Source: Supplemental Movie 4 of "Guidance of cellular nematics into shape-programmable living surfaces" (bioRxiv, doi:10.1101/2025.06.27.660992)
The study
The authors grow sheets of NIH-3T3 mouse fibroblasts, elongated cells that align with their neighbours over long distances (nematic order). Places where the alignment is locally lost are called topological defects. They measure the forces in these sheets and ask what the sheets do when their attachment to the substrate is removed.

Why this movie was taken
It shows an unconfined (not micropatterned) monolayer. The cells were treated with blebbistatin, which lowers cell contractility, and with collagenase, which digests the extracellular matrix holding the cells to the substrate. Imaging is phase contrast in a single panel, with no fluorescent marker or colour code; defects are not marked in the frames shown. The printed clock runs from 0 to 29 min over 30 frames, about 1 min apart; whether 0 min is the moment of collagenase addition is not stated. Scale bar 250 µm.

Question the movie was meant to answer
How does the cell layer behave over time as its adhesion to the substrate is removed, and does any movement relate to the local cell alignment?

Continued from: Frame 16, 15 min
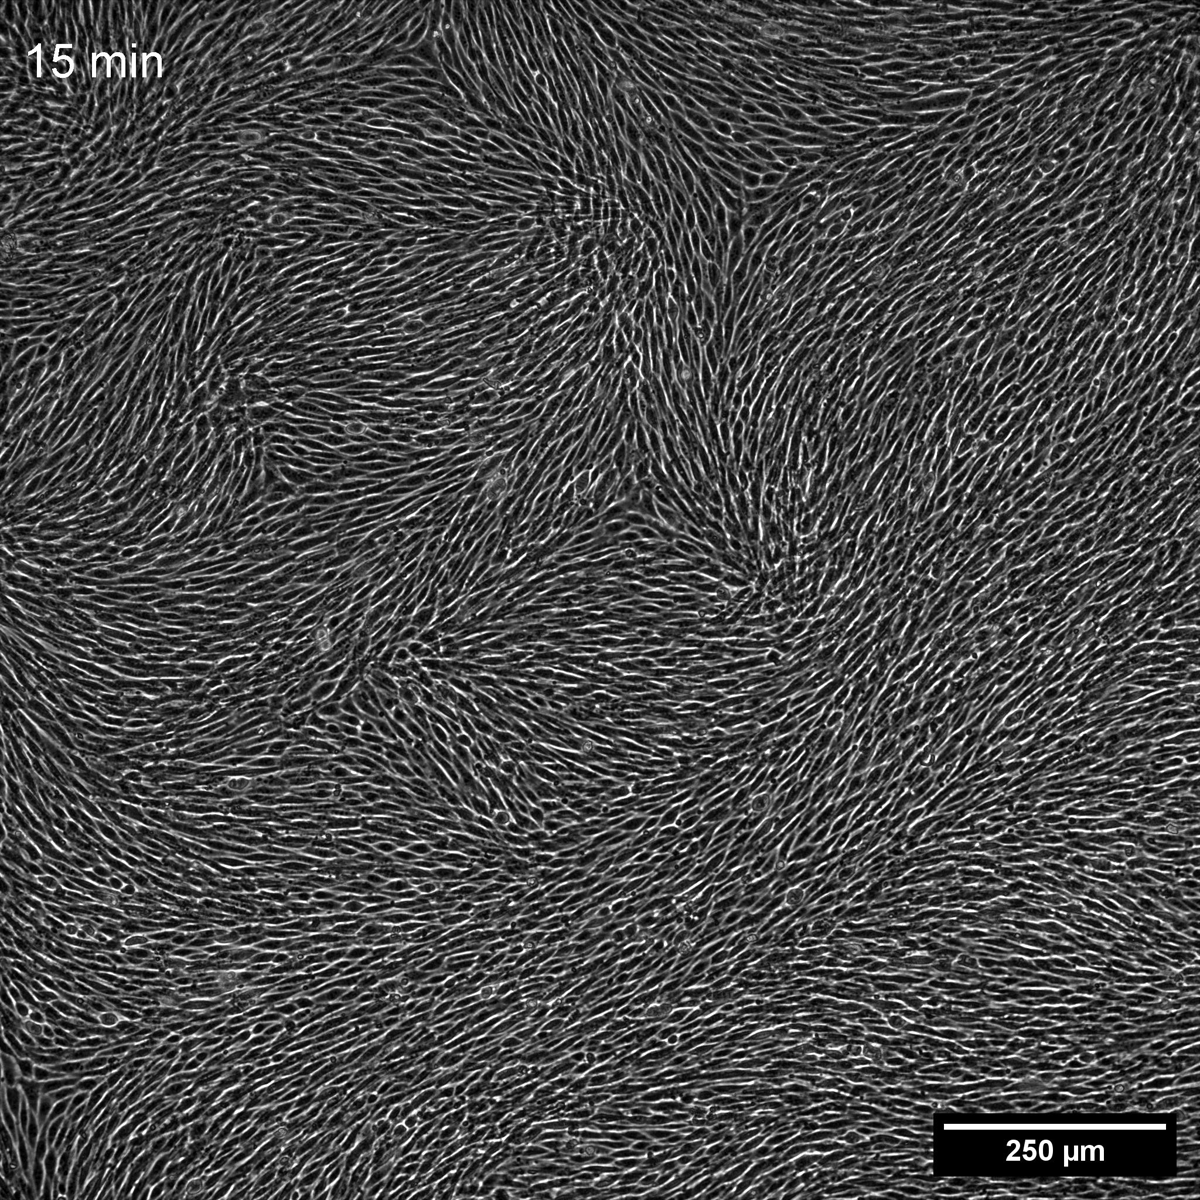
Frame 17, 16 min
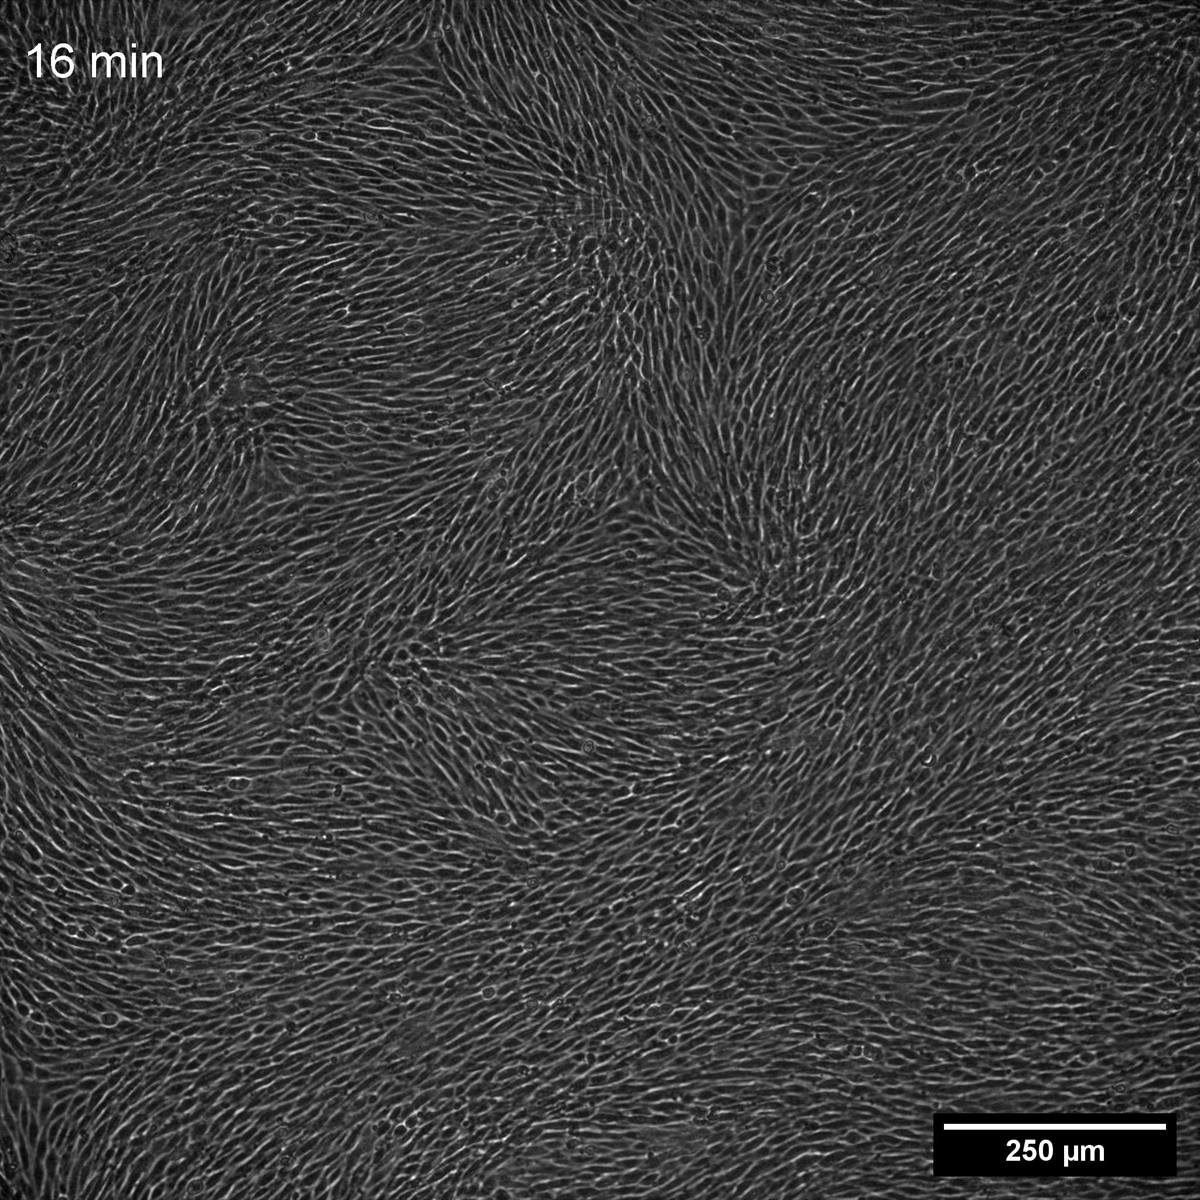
The fibroblast sheet stays in place through 16 min. Spindle cells in the bending aligned domain and the rounded cells among them keep their positions and neighbours, and the threefold junctions and comet-like heads remain closed. The remaining attachments, between cells and to the matrix, still balance whatever tension blebbistatin has left.

Cell edges lose contrast abruptly over almost the whole sheet, much faster than the slow fading before. A loss this sudden and widespread, without sideways movement, is best explained by a change of focus or illumination. Simultaneous loosening of the whole layer is less likely, since collagenase should free patches unevenly. Some patches within the aligned domain look softer than their surroundings, so slight local lifting or a change in cell height remains possible. Only later sliding, gaps or retraction of those cells would show that anchorage had failed there; neither defects nor aligned regions have yielded yet.

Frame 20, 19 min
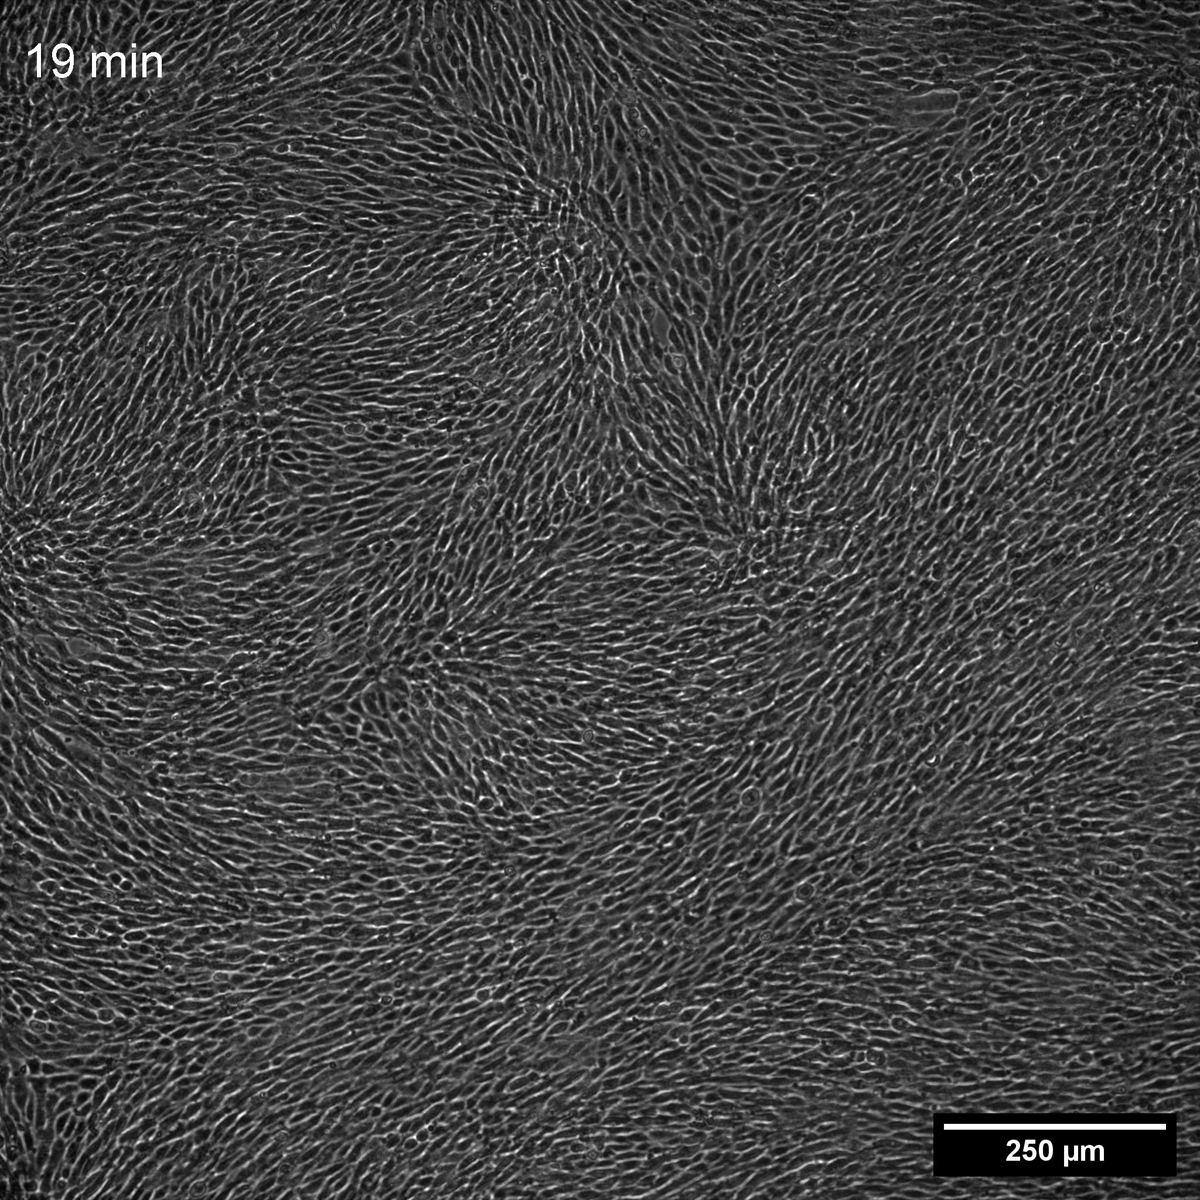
The fibroblast sheet has begun to release and contract. The +1/2 heads reverse their earlier head-first creep and retract tailward by about 40 µm, barely moving at first and covering more than half of that in the last minute. Tissue far from these heads typically shifts 5 to 14 µm. The upper, central and left-edge heads travel in different directions, each toward its own tail of aligned cells, which rules out a stage drift.

The sheet shortens along the local cell axis by about 5% in total and widens across it by about 3%, and many spindle cells look shorter and broader. Cells probably contract along their long axes as collagenase cuts their anchorage. Bending alignment around a +1/2 defect leaves such directional tension unbalanced, and in contractile myoblast sheets the flow at the core is likewise tailward [PMC10019763]. Residual myosin activity despite blebbistatin, or recoil of stored elastic tension, could supply the force.

At the upper threefold junction, cells shift little but their patch widens by about a tenth, probably stretched by the retracting head beside it. A few smooth, pale patches appear between cells; thinned cells or early gaps are both possible.

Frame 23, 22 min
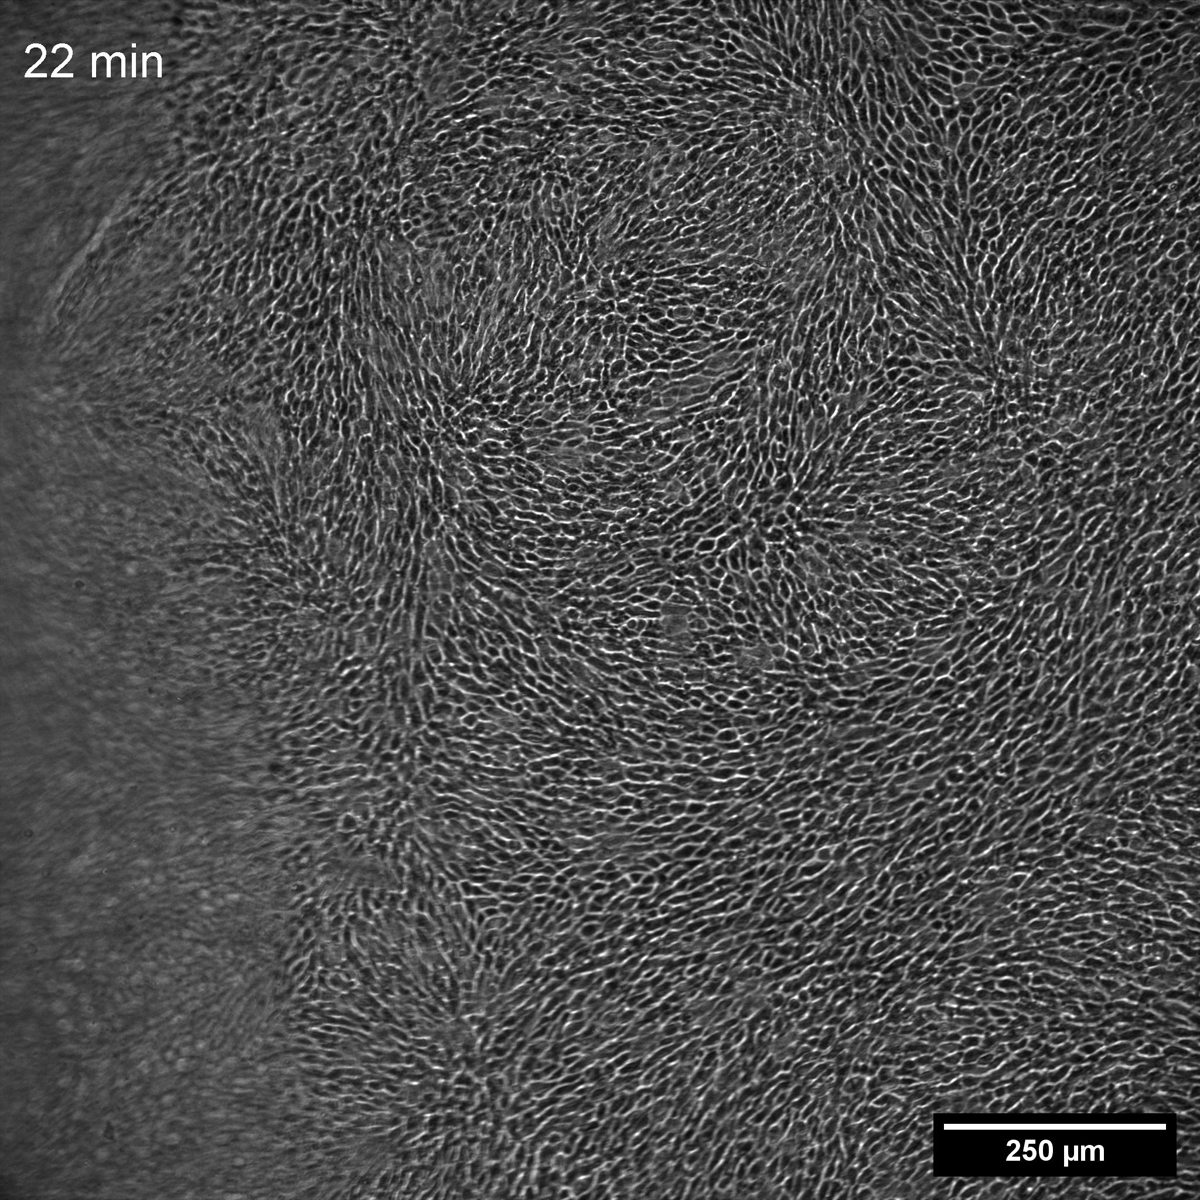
The fibroblast sheet passes from local contraction to wholesale detachment. Until 21 min the +1/2 heads keep creeping tailward, each in its own direction, by roughly 30–40 µm, as unbalanced tension along the aligned cells would predict. Over the next minute the whole visible layer slides in one direction by hundreds of micrometres.

The left-side defects travel farther than the central head, and the distances between defects shrink by about a fifth, so the cells are truly contracting; stage movement alone could not do this. Spindles become shorter and rounder, yet neighbours stay joined and the defects remain recognisable. Cell–cell adhesion therefore outlasts matrix anchorage.

The trailing side blurs and shows a curved fold-like line, so that part has probably lifted from the substrate. Collagenase has likely cut the last anchors at an unseen edge, letting residual or stored tension pull the sheet toward regions still held. This large slide reflects sheet-wide force balance, so only the earlier, slower motion can be tied to local alignment.

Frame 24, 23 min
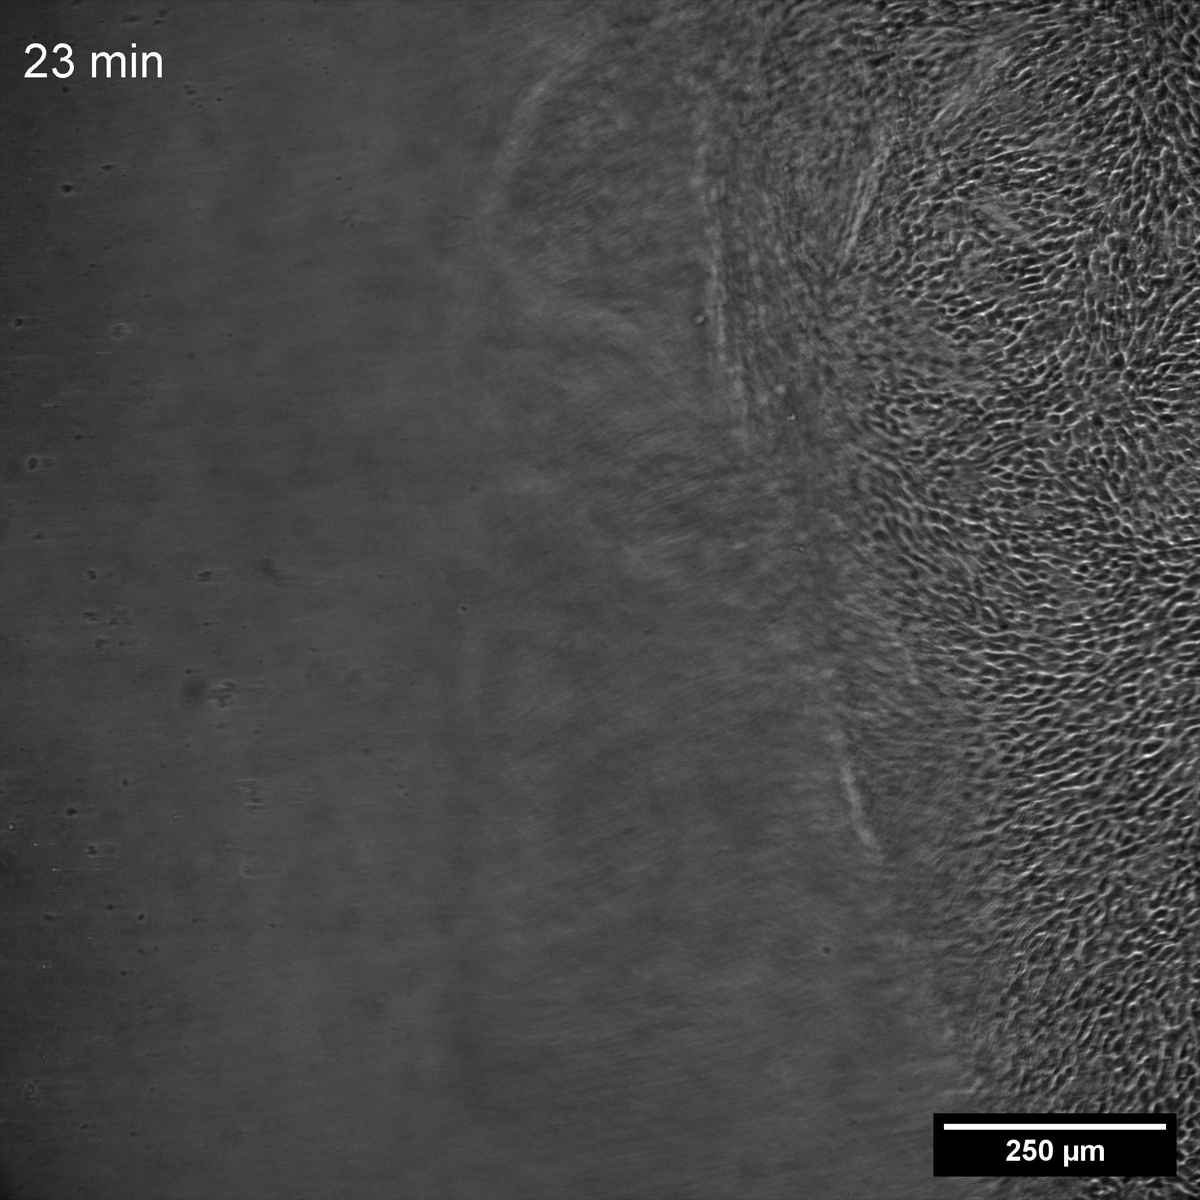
The fibroblast sheet peels away as one connected layer, sliding roughly another 400 µm in a single minute and leaving behind cell-free substrate with only scattered specks. This clean separation suggests that anchorage failed at the matrix while cell–cell adhesion held. The blurred margin and bright, crease-like lines indicate that the trailing part has lifted and is folding, though which layer lies on top cannot be told.

Cells still in focus remain joined, many of them short and plump. The converging pattern of the former left-edge +1/2 head survives the trip and now lies at the lifting margin, while the central +1/2 head has been carried out of view. The parts of the sheet that can still be followed share nearly the same displacement, so alignment is carried along rather than steering it. Most of the motion is translation, with modest further shortening.

Such speed under blebbistatin fits release of stored tension, or pulling by sheet outside the view, better than crawling. Once the layer floats, fluid flow could also carry and fold it, so this stage says little about defect-driven forces.

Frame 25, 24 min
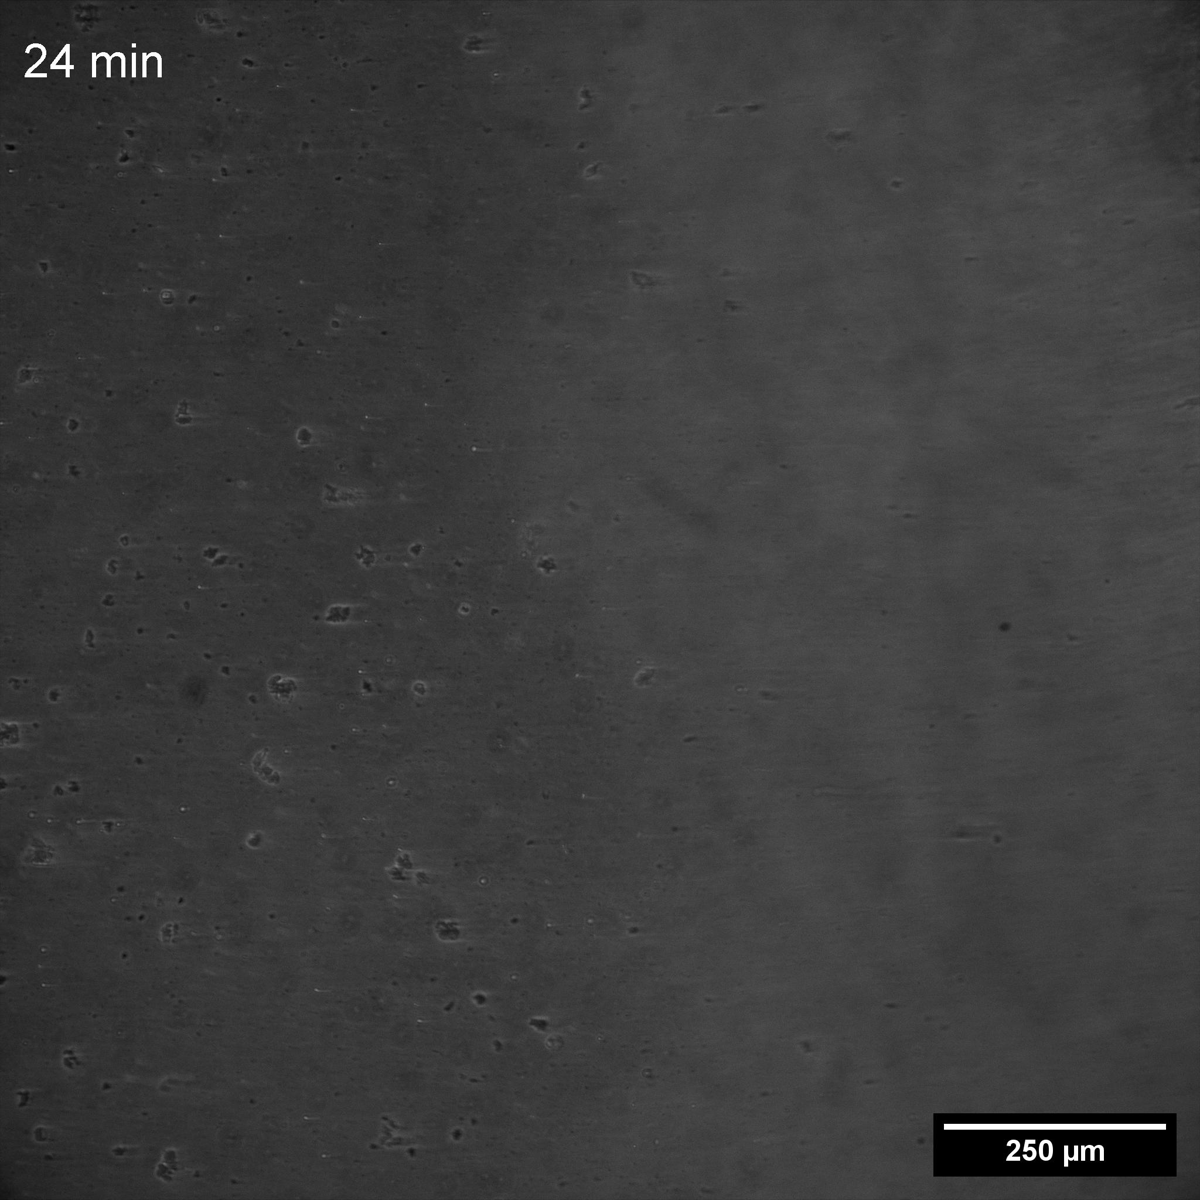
The fibroblast sheet has now left the imaged substrate. No recognisable cells remain where a dense layer stood a minute ago, so its in-focus part has withdrawn at least about 400 µm further in the same direction. Sharp specks on the bare surface show that the focus there is good enough to reveal attached cells. Mass cell death would have left many rounded cells or fragments in place, so the clean surface fits failed matrix anchorage with cell–cell adhesion holding to the end.

Scattered clumps and fine points remain, several with short tails trailing the way the sheet went. These may be torn matrix or membrane strands combed out by peeling, or debris smeared by flow. A diffuse haze on the exit side could be lifted sheet far out of focus, but no cells can be resolved in it.

Residual tension, pulling from unseen sheet and fluid flow remain possible drivers. With the defects out of view, this interval adds nothing on alignment; that evidence rests on the +1/2 heads, which crept head-first while anchored and tailward once release began.

